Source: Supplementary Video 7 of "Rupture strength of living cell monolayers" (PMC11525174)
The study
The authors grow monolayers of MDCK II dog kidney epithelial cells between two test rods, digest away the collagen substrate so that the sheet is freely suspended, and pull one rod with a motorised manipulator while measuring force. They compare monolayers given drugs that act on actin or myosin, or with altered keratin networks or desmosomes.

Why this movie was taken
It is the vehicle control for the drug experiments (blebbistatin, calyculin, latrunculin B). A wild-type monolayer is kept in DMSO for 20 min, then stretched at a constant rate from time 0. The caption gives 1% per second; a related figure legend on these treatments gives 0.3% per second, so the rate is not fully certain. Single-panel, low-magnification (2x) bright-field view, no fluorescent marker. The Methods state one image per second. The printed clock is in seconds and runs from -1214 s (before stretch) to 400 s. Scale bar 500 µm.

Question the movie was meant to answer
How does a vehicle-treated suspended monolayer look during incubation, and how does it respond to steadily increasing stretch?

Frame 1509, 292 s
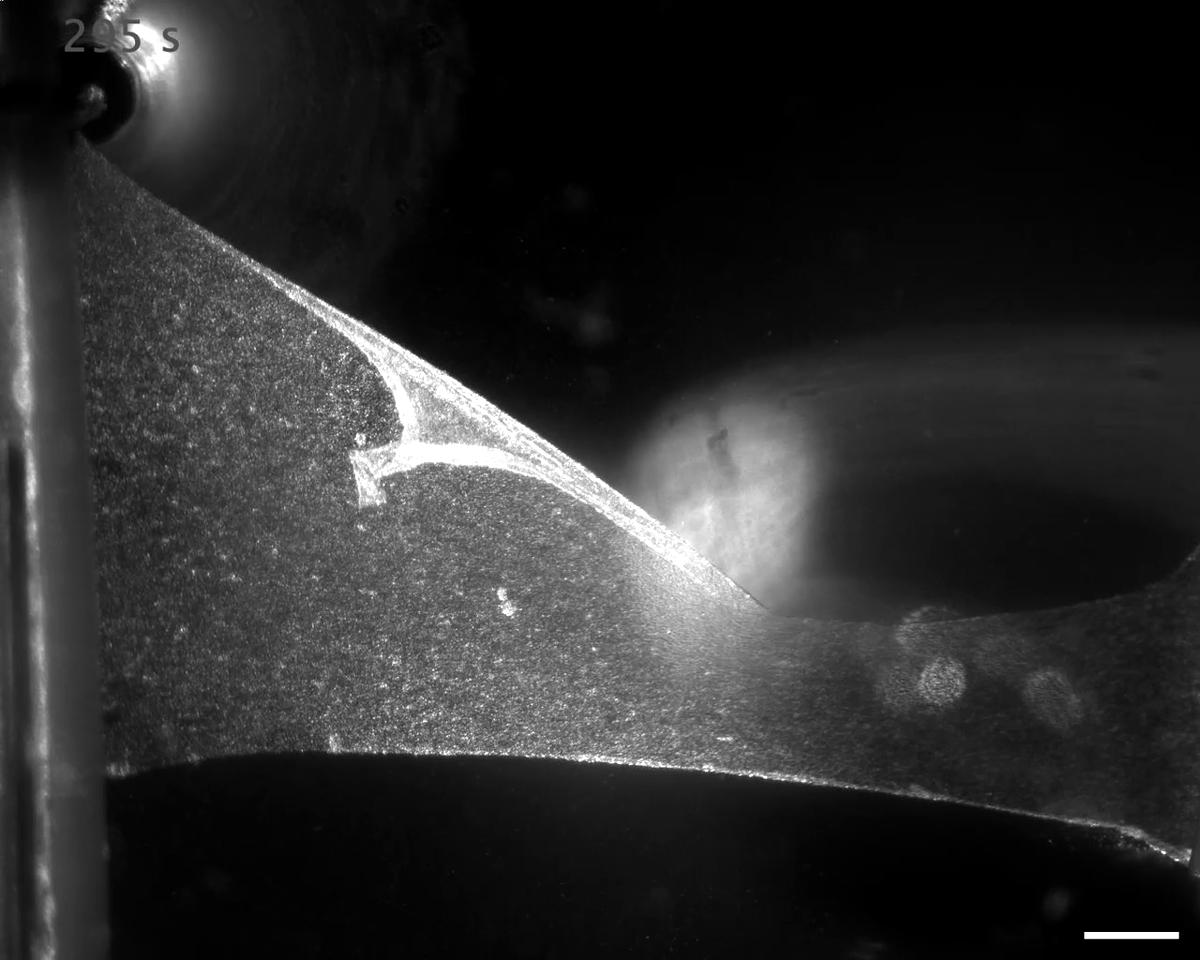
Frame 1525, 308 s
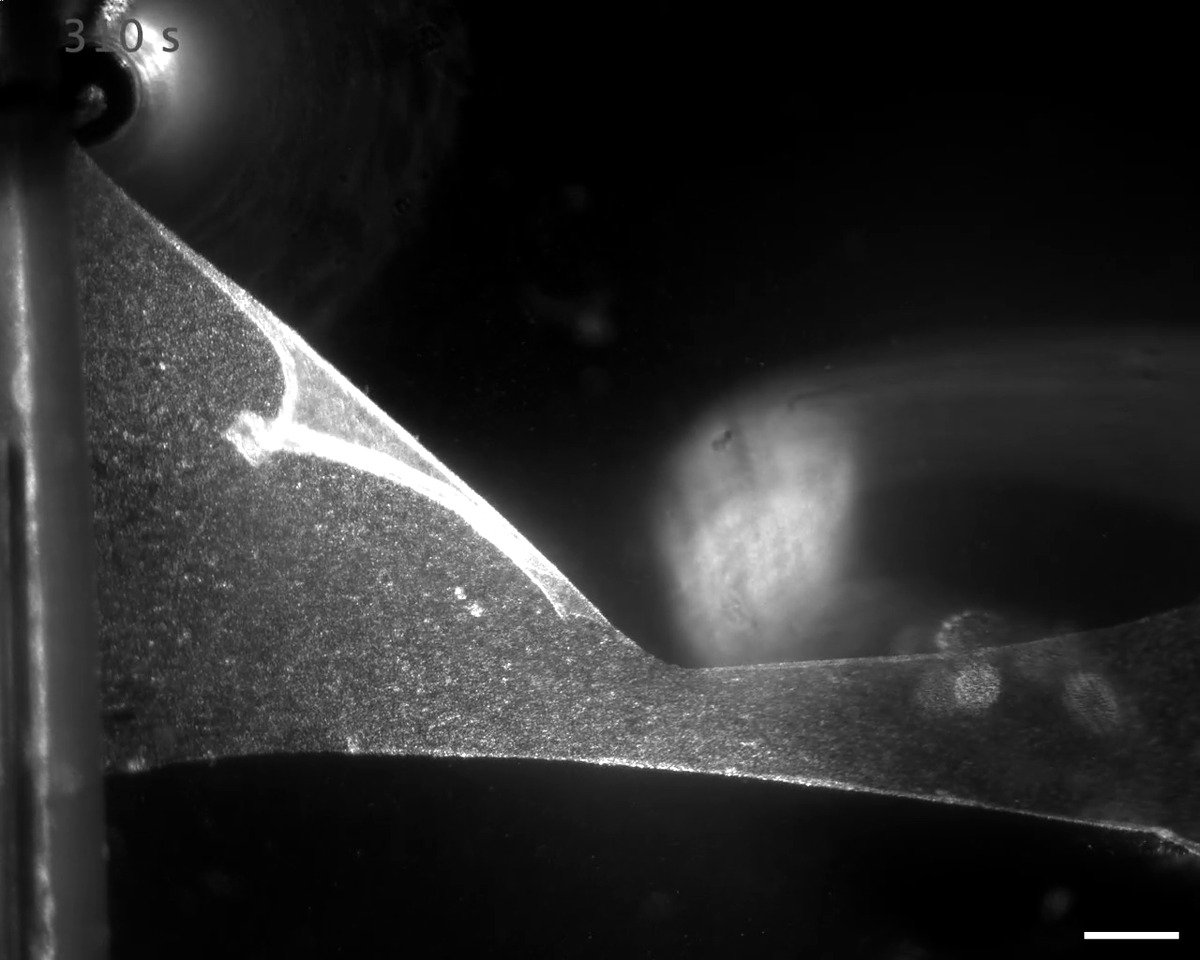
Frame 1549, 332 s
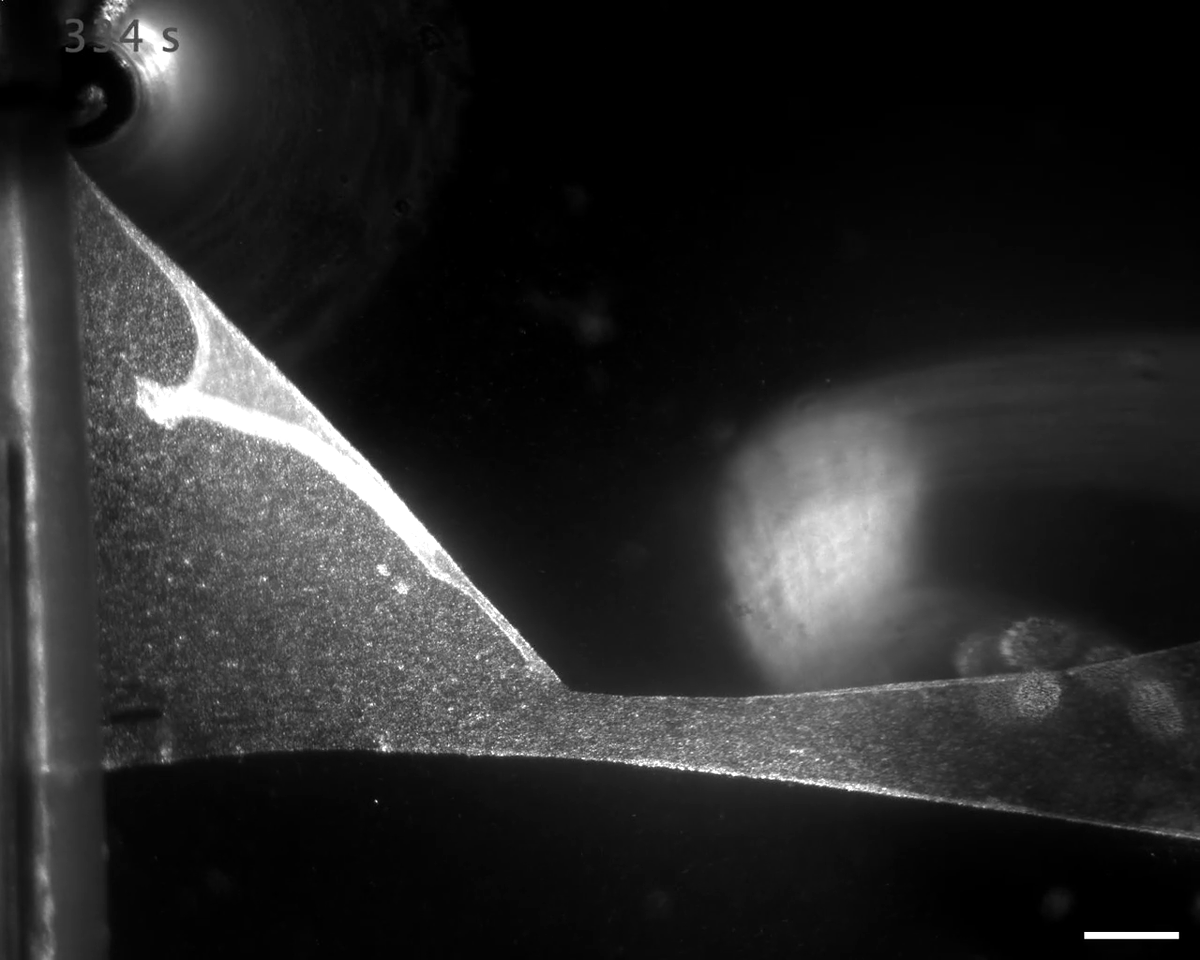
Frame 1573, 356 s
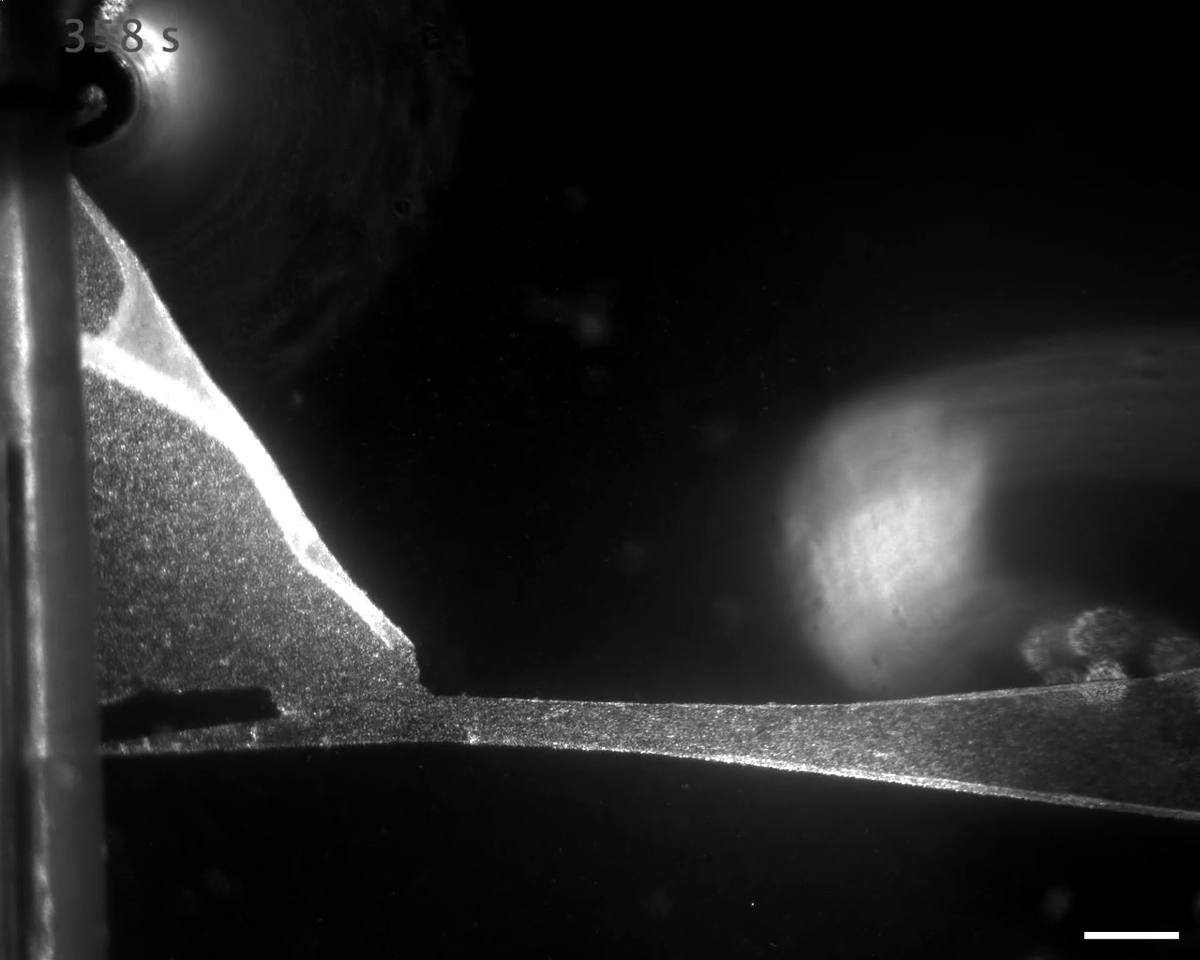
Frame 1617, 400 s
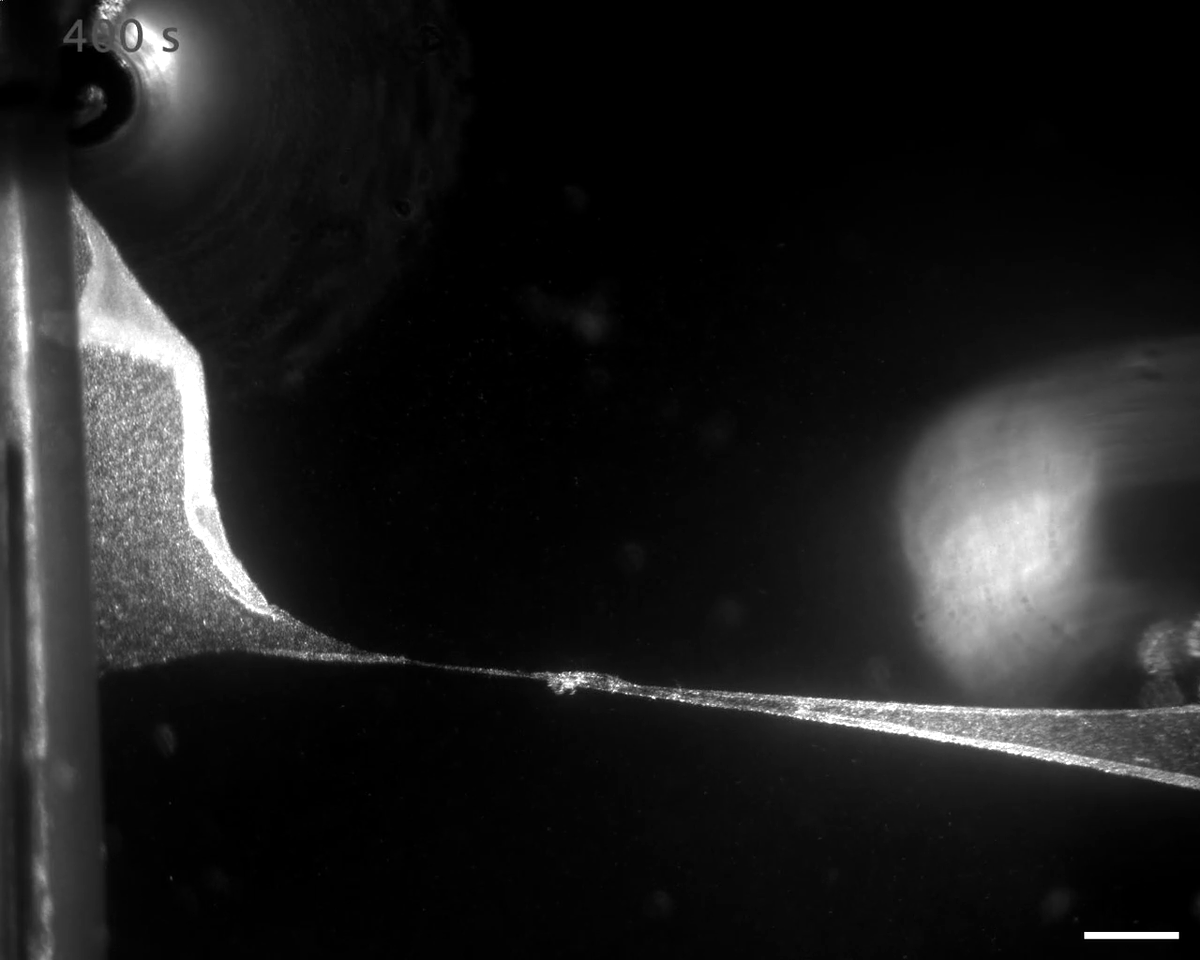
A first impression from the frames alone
The free edge of the released flap carries a broad bright rim that thickens with time, as if rolling up. From about 292 s the flap is a smooth doubled triangle bounded by a much brighter rim, and that rim looks clearly thicker by 332-353 s. Several stacked layers would scatter more, so the torn edge may be curling. In other work, suspended epithelial sheets curl at free edges because myosin is distributed unequally across cell height. If so, cells stretched severalfold regain active bending within seconds to tens of seconds of unloading. Passive piling-up during recoil is the main alternative. Intact margins before the tear show no such broad roll.

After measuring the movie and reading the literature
Torn edge of released cell sheet probably curls
When an overstretched sheet of kidney cells tears, the loose torn edge gathers within seconds into a bright band roughly 0.1 mm wide, probably by folding or rolling over, but the band widens in steps as tissue is released and not steadily, and its cause is untested.

The decisive tests are missing: no side view shows layers, and no matched myosin-inhibited flap exists in these movies. The growth test that could be run went against steady rolling.

A stretched MDCK sheet in DMSO tears at its upper right, and a flap flips onto the intact sheet between about 272 and 278 s. Its torn edge carries a saturated bright rim, against 181-202 for the doubled flap and 61-72 for the single sheet. The rim goes from 74 to 97 µm by 287 s, holds to 299 s, steps to 117-127 µm by 302-311 s, then is flat or slightly falling to 335 s. Net growth falls in fast-moving intervals (+66 µm) and not in slow ones (-6 µm). Later thickening coincides with contact with the rod. The original margin of the same flap also has a bright rim, but narrower and shrinking, so exposure drift is not the cause.

The clearest second case is the NS-shRNA control (1 of 5 other movies with a comparable slack flap). There a rim forms on a crack front in single-layer tissue, reaching about 73 µm in about 6 s and then holding at 72-79 µm. During that plateau the front retreats about 190 µm relative to a tissue speck, which a simple heap should not do without widening. The torn rim is wider than the old margin in 2 of 2 flaps measured. A fold or roll at the torn edge is therefore my best reading, about 0.6, with passive heaping the main rival.

Cause is untested. Blebbistatin cut ends show no rim for the 3-6 s filmed, but a torn flank in that same movie gains a bright strip, median 40 µm wide, by frame 1450. Latrunculin leaves a crumpled bright flap. A taut WT torn edge also carries a band, so release from tension is not a strict condition. I therefore claim no myosin dependence, and nothing beyond these movies.

The source paper pictures such edges after rupture in Extended Data Fig. 6a, Fig. 4b and Fig. 1c, without comment in the legends; passages searched in text and supplement do not describe them. Its drug figure plots only stiffness and rupture values. The same group's 2020 paper on curling of monolayers could be confirmed only by citation. This is best filed as a modest new case of a known behaviour: quick edge gathering after tearing, stronger at the torn edge than at the old one.

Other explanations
1. Passive recoil: stretched cells at the tear shorten, thicken and heap up. About 0.35. For: step-like growth with recoil; bright crumpled flaps persist with blebbistatin and latrunculin; late bright strip in blebbistatin. Against: NS-shRNA rim plateaus during about 190 µm net retreat; torn rim exceeds old margin in 2 of 2 flaps.
2. Passive elastic curl from unequal stored strain across cell height, no motors: about 0.3, overlapping the curl reading; not separable from active bending here.
3. Fluid drag rolling the flipping flap: may shape the corner tag. Against as cause of the rim: it forms on the NS-shRNA front before any flip.
4. Actin purse-string thickening: about 0.05; tens of µm in about 4 s is too wide and fast (inference).
5. Exposure, saturation or threshold: about 0.03; the two rims of one flap move in opposite directions at one threshold. Saturation does prevent layer counting.
6. Only the doubled flap: rejected; doubled interior 181-202, rim saturated, and the NS-shRNA rim is on a single sheet.

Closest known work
NEAREST OPENED: PMC11525174 (source; passages and figures), which pictures bright edges after rupture without comment; and PMC9844985 (passages opened), a theory paper that cites Fouchard et al. 2020 for active bending moments from actomyosin differences along the apicobasal axis; no torn suspended sheets in what I read.
NEAREST KNOWN, NOT OPENED: Fouchard et al. 2020 PNAS, 'Curling of epithelial monolayers reveals coupling between active bending and tissue tension'; no working PMC id, title and authors confirmed only from the reference list in a check. It shares authors Fouchard, Kabla and Charras with the source. From memory, unverified: suspended MDCK sheets curl at a free edge in a myosin-dependent way and tension flattens them.
PMC3248374 (review on folding and rolling of cell sheets): only the abstract opening seen (a check or 37 search lists; I recall it from 37), not opened.
LEFT AS NEW: rim timing on edges made by tearing after several-fold stretch, and torn rim wider than old margin in 2 of 2 flaps.

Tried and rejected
Whole-component skeleton width: merged fold, creases and background disc; used only for scale and sheet brightness. First profile method: tip detection failed before frame 1519; replaced by a check. Original-margin width before 308 s (creases) and torn width after 341 s (rod) discarded. NS-shRNA 'width >3x sheet': capped by window and includes halo. NS-shRNA margin width at threshold 95 was zero, which overstated the contrast; relaxed thresholds at frame 406 give 40-86 µm, and frame 404 margin gave zero at all thresholds, probably because the edge was not found, so it is not used. Speck position at frame 403 jumped off target and is not used. Claim that only the torn edge brightens: withdrawn. Claim that blebbistatin removes the rim: withdrawn. Four literature searches did not return Fouchard 2020.

